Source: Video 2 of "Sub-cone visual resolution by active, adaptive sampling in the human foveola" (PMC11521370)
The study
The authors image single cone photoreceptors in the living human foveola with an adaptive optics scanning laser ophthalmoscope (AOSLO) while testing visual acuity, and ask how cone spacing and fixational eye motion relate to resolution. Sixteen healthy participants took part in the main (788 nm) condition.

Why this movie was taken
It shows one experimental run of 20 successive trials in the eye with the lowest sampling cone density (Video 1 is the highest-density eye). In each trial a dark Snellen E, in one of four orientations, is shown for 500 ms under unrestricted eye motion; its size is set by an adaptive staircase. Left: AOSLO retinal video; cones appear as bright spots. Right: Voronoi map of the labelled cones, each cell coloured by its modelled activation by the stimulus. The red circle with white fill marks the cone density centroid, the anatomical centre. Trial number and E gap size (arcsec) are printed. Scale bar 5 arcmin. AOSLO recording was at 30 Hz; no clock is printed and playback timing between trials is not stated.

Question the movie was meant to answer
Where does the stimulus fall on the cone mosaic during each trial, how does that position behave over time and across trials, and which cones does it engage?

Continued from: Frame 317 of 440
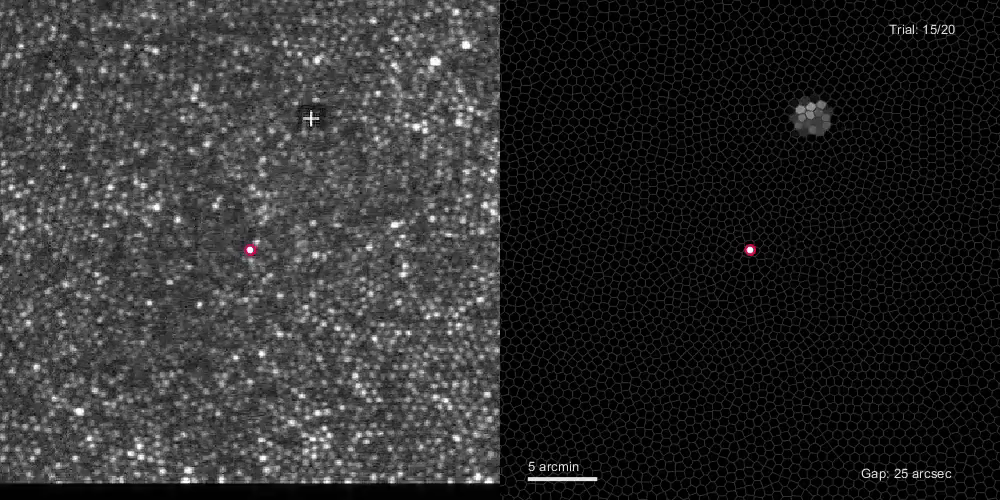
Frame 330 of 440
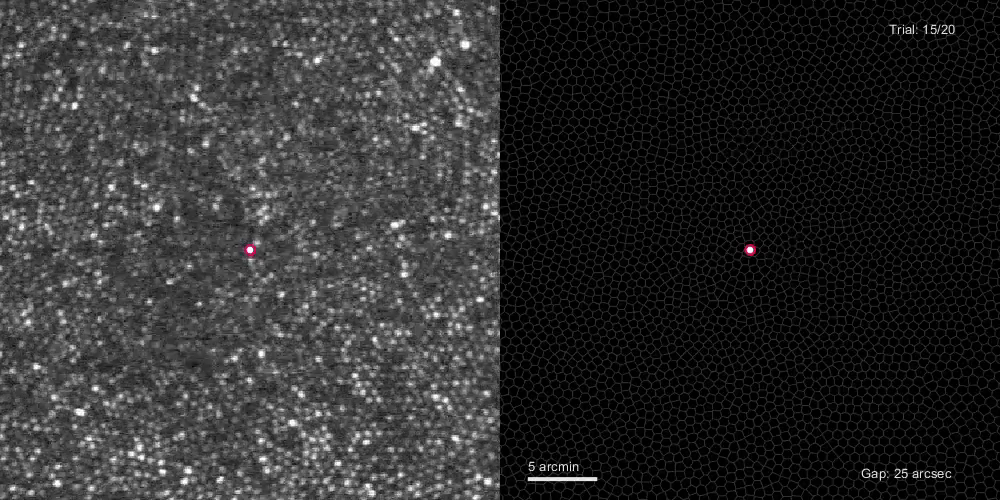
The eye keeps drifting through the rest of trial 15, sweeping the E about 5 arcmin, mostly sideways, across foveolar cones well above the density centroid. The E crosses directly above the centroid and ends slightly past it, so its distance falls only from 10.5 to 8 arcmin. Its speed briefly reaches about 40 arcmin/s and then falls steadily to under 10 by offset, so my "slow drift" described only the start. The change in speed is gradual and no step exceeds 1.4 arcmin, which favours drift over a microsaccade.

The path wavers slightly up and then down, with a net descent under 2 arcmin, so the downward bias persists only weakly here. The missing strip closes alongside.

The E shifts about two and a half letter widths, giving largely new cones every few frames. Modelled activation peaks strongly in a compact core, then dims without showing separate bars, probably as the blurred bars change alignment with the cones. It vanishes at offset; without the letter, small gaze shifts afterward cannot be followed.

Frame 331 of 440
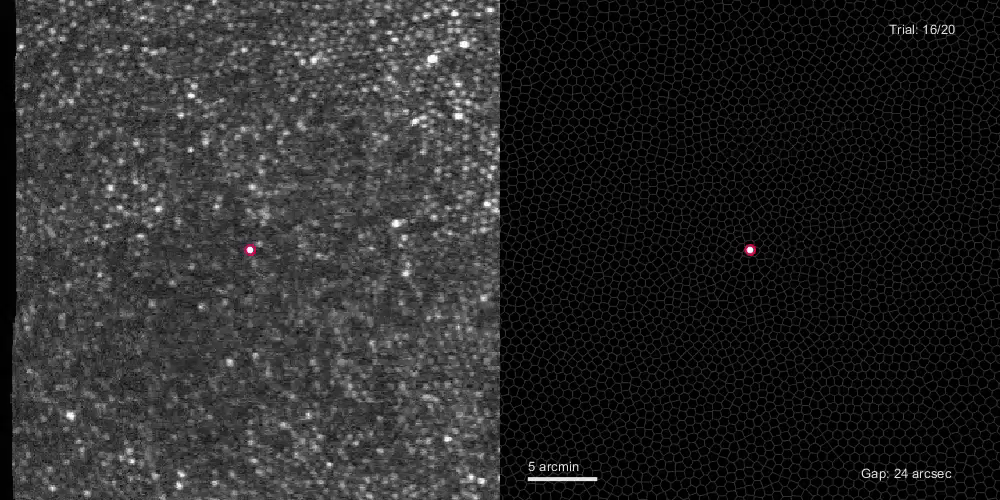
The foveola is back at its pre-stimulus baseline for trial 16: no E lies on the retina and the model activates no cones. The small cone cluster beside the density centroid keeps its place. Farther out, below and to one side, a bright landmark sits about one cone spacing from its former position, probably uncorrected eye motion warping the line-by-line image rather than movement of the cone itself.

A strip about 1 arcmin deep is now missing along one side, suggesting a small sideways gaze offset. Its edge shifts by only about 0.3 arcmin down the scan, consistent with drift and unlike trial 15's steep wedge. Cones look dimmer and softer, especially in the central and lower mosaic, probably from uneven optical quality or motion.

The gap falls to 24 arcsec, suggesting trial 15 was answered correctly although its E stayed at least 8 arcmin off-centre. A correct guess, at one in four, remains possible.

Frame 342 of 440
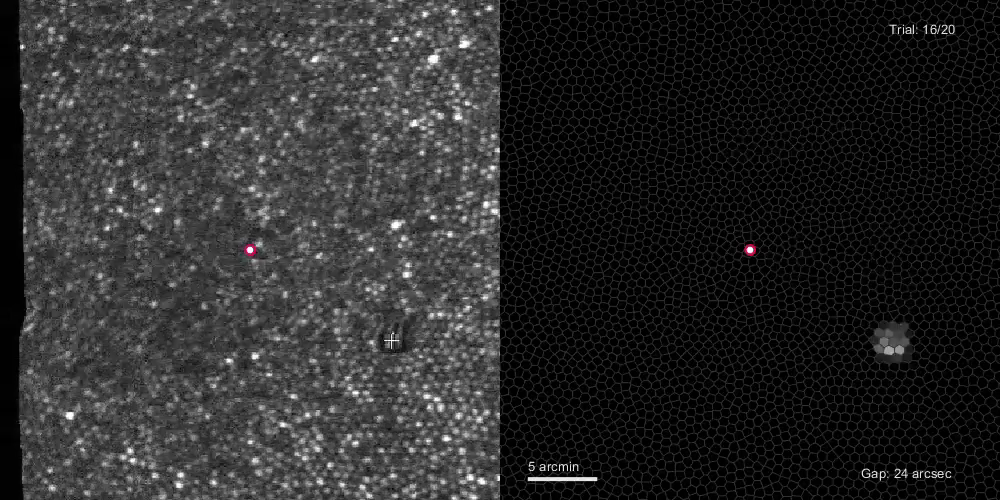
The eye drifts steadily downward through trial 16, carrying the E past the foveal centre rather than onto it. The E first appears about 10 arcmin to one side of the density centroid and 5 arcmin above its level, then ends nearly 7 arcmin below. Its distance barely dips, from 11 to 10 arcmin, before rising to 12. This supports a habitual downward drift and weakens recentring as its explanation. The speed stays near 45 arcmin/s, well above the average drift of about 10-18 arcmin/s reported in other observers doing an E task [PMC12922710], but the steps are even, about 1.5 arcmin per frame for eight frames, so fast drift fits better than a microsaccade.

The E crosses nearly six letter widths, reaching largely new cones every frame or two. These cones are more widely spaced than at the centroid, so a gap covers only about 0.6 spacing. Modelled activation brightens and dims along the path, without separate bars. The lower cones are often strongest, fitting the E's arms-up orientation. Sharper cones now support my view that the earlier softness was optical or motion-related.

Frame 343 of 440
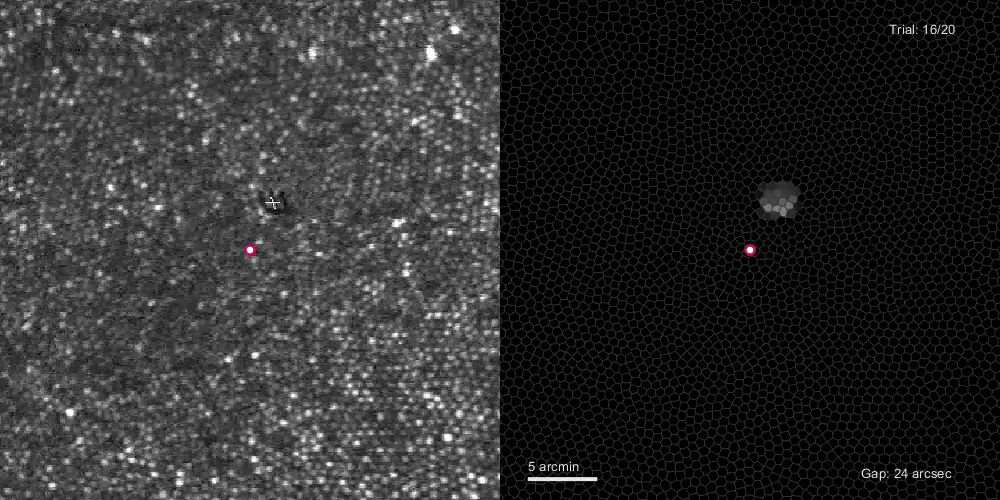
The eye makes a microsaccade in mid-trial, throwing the E about 13 arcmin up and sideways in a single frame. It cancels the downward drift and most of the sideways offset, cutting the distance from the density centroid from 12 to about 4 arcmin. At 30 Hz this is at least 400 arcmin/s, roughly nine times the preceding drift. Landmark cones stay nearly in place and the missing strip closes, so this is gaze moving rather than failed registration. The letter's marker is also sheared, suggesting the eye was still moving as those lines were scanned.

Recentring, which I discounted for this trial's drift, is therefore achieved by the jump. It probably corrects an error accumulated over the first few hundred milliseconds, a plausible saccadic reaction time. The E lands on entirely new, more closely packed cones, yet again above the centroid. The model's lower cones remain strongest, strengthening the hint of arms up.

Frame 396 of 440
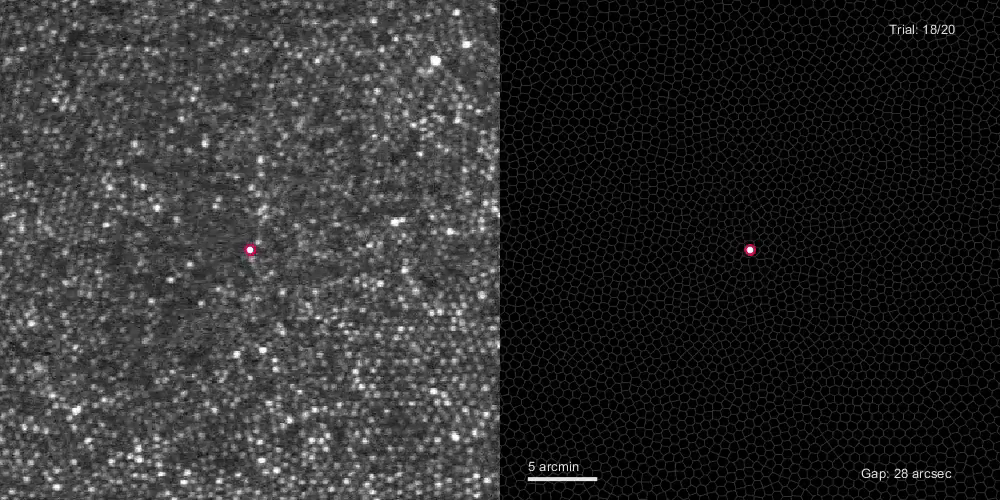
Landing on the densest cones does not guarantee a correct answer. After trial 16's microsaccade the E shifts back about 2 arcmin sideways in the next frame, perhaps the end of an overshoot, then stays about 4 arcmin from the density centroid for the last 150 ms. The gap then rises to 26 arcsec, suggesting an error despite recentring. Trial 17's E lands within 1 arcmin of the centroid, drifts down to just under 3 arcmin below, then turns back up and ends across the centroid. The gap rises to 28, suggesting another error, whereas trial 15 was apparently correct 8 arcmin off-centre. Near threshold, blur, neural noise and guessing probably outweigh landing site on any one trial.

Trial 17's return path reverses the habitual downward sweep; trial 18 resumes it. Its E falls from nearly 8 to 4 arcmin in the first 200 ms, then creeps to just under 3, still above the centroid. Both paths average about 14-15 arcmin/s, typical of drift. The E travels roughly three letter widths along each path, handing it to largely new cones. Only about four modelled cones span the letter, unequally active without clear bars; activation then vanishes at offset.

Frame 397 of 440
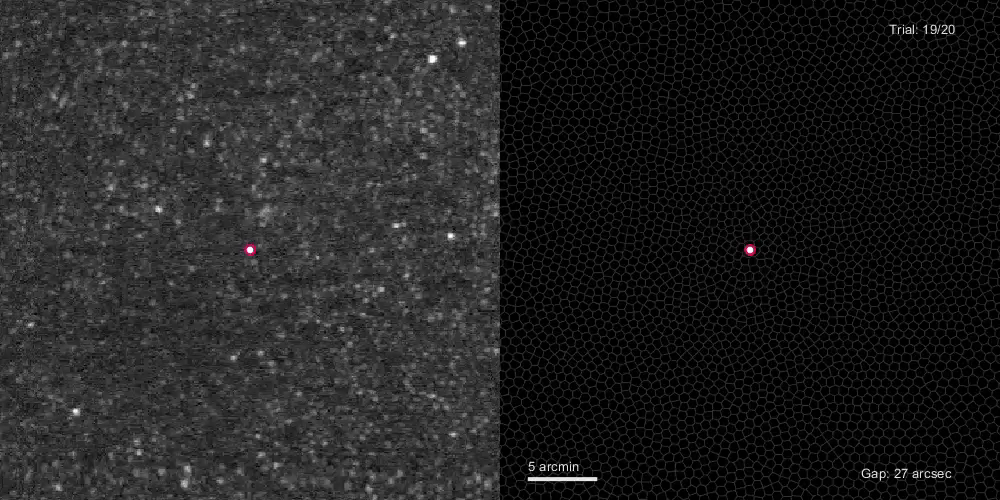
The foveola is back at its pre-stimulus baseline for trial 19: no E lies on the retina and the model activates no cones. Cones across almost the whole field look much dimmer and softer than at the end of trial 18, and only a few strong reflectors still stand out. Because these landmarks keep their places to within about 0.4 arcmin, less than one cone spacing, the same mosaic remains in register. So broad a loss of contrast probably reflects tear-film break-up, a focus change or a shifted pupil, not cone signalling. If the E passes through the same degraded optics, its bars would reach the cones with less contrast than the model assumes.

The gap falls to 27 arcsec, suggesting trial 18 was answered correctly with the E 3.5 arcmin or more off-centre; a lucky guess remains possible. After two apparent errors, this keeps the staircase hovering near threshold, with a gap of about three-quarters of my estimated cone spacing. No missing strip signals a large gaze offset.

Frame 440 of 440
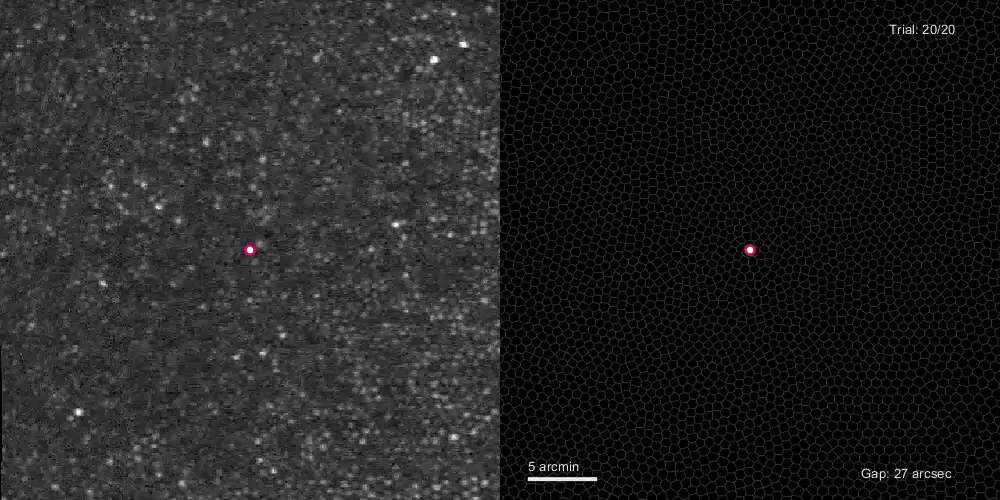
The eye circles the foveal centre in trial 19 but drifts away from it in trial 20. Trial 19's E lands under 2 arcmin from the density centroid, passes down beside it to about 3 arcmin below, then turns back up and ends about 1 arcmin away. Trial 20's lands nearly 8 arcmin away, above and to one side, moves in to 6.5 arcmin over the first 130 ms, then slides outward and slightly down to more than 8. Both paths are continuous at about 15-19 arcmin/s, typical of drift.

Each path spans about three or four letter widths, handing the E to largely new cones. The model engages roughly 15-25 clearly, without separate bars. In trial 20 it is bright for the first few frames and then dims as the letter moves; in trial 19 it fluctuates and is strongest in the last frame. It clears at offset. Cone reflections stay dim and soft through both trials, with just over half the contrast of trial 18, so the optical loss had not recovered.

The gap stays at 27 arcsec, so trial 19's outcome cannot be inferred; trial 20's is not shown. Across the run, the E landed above the centroid in 19 of 20 trials and ended closer to it in 18, yet scattered widely. Even in this lowest-density eye, near-threshold acuity relied on changing groups of cones rather than one fixed spot.

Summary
Foveolar cones sample the E through optical blur while fixational eye movements slide it over them, so a fixed letter becomes changing light signals. Each trial fills 22 frames (about 0.73 s at 30 Hz), and the E is present in exactly 15 of them, matching 500 ms; the time between trials is not shown.

In trial 1 (frames 5-19) the E looped within 2 arcmin of the density centroid. Trial 2 (27-41) began 14 arcmin away and ended 7.5 away. Landing sites then scattered, above the centroid in 19 of 20 trials, and continuous drift usually carried the E several arcmin downward or sideways. It ended closer than it landed in 18 of 20 trials; trials 8 and 20 ended farther away. Drift paths were about 6.5-11 arcmin long, averaging 14-24 arcmin/s outside trial 16, whose drift reached about 45. One clear microsaccade during a stimulus came at frame 343, moving the E 13 arcmin and much closer to centre; a probable one preceded trial 15 (309).

The gap went from 36 to 31, rose to 42, fell to 24 arcsec by frame 331, then hovered at 24-28. Modelled activation split into separate bars at large gaps (frame 74), became graded patches at small ones, and cleared at offset. Cone reflections dimmed gradually over trials 1-13, recovered at frame 287 and dropped again at 397, probably optical changes.

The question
The movie answers position clearly. The E landed from under 1 to 14 arcmin from the centroid (median 7.5) and ended from under 1 to about 8.5 (median 3.5). The approach was not uniform in time: the median distance stayed near 7 arcmin for about the first 100 ms, fell to about 4 by 300 ms, then levelled off. Within trials the E travelled several letter widths, handing it to new cones, with one evident microsaccade.

The engaged cones are answered only partly. The model lights a few dozen cones early and about 15-25 near threshold, unequally, and several times as many over a whole trial, but this is calculated activation, not measured signalling. Its frame-to-frame brightening and dimming probably reflects how the blurred bars align with cones. Responses are not shown, so outcomes come only from gap changes. One run cannot show how position or drift affects acuity.

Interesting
1. Gaps of 24-28 arcsec were smaller than both the cone spacing (about 36 arcsec) and the row-to-row spacing (about 31), and trial 15 was apparently correct 8-12 arcmin off-centre. In other work, thresholds fall from about 1.07 times row spacing with almost no retinal motion to 0.75 at 600 ms [PMC12922710], so drift may add orientation information. I am confident of the mismatch, unsure of the cause here; guessing and staircase noise remain. Test: stabilise the E on chosen cones and compare thresholds with natural motion.

2. The E usually landed above the centroid and swept downward in the image, mostly 100-300 ms after onset. The highest-density eye in Video 1 also landed above in all 20 trials and ended closer in 17, with a smaller shift. Other work finds the preferred locus above the centroid and downward drift through the stimulus in every observer [PMC12247686]. A shared drift habit, or drift triggered by the letter, could each explain this. I am confident of the pattern, unsure of the cause. Test: compare trials with and without a letter, and vary onset time.

3. One reflector in the lower mosaic changes brightness independently: bright in trials 1-5, roughly half as bright by trial 7 (frames 133-154), faint through trial 13, and bright again from frame 287, while a reflector in the upper mosaic stayed steady. Outer-segment interference could cause this. Low confidence, because the recovery coincides with a field-wide optical change. Test: track registered cones over hours, with phase-sensitive OCT.

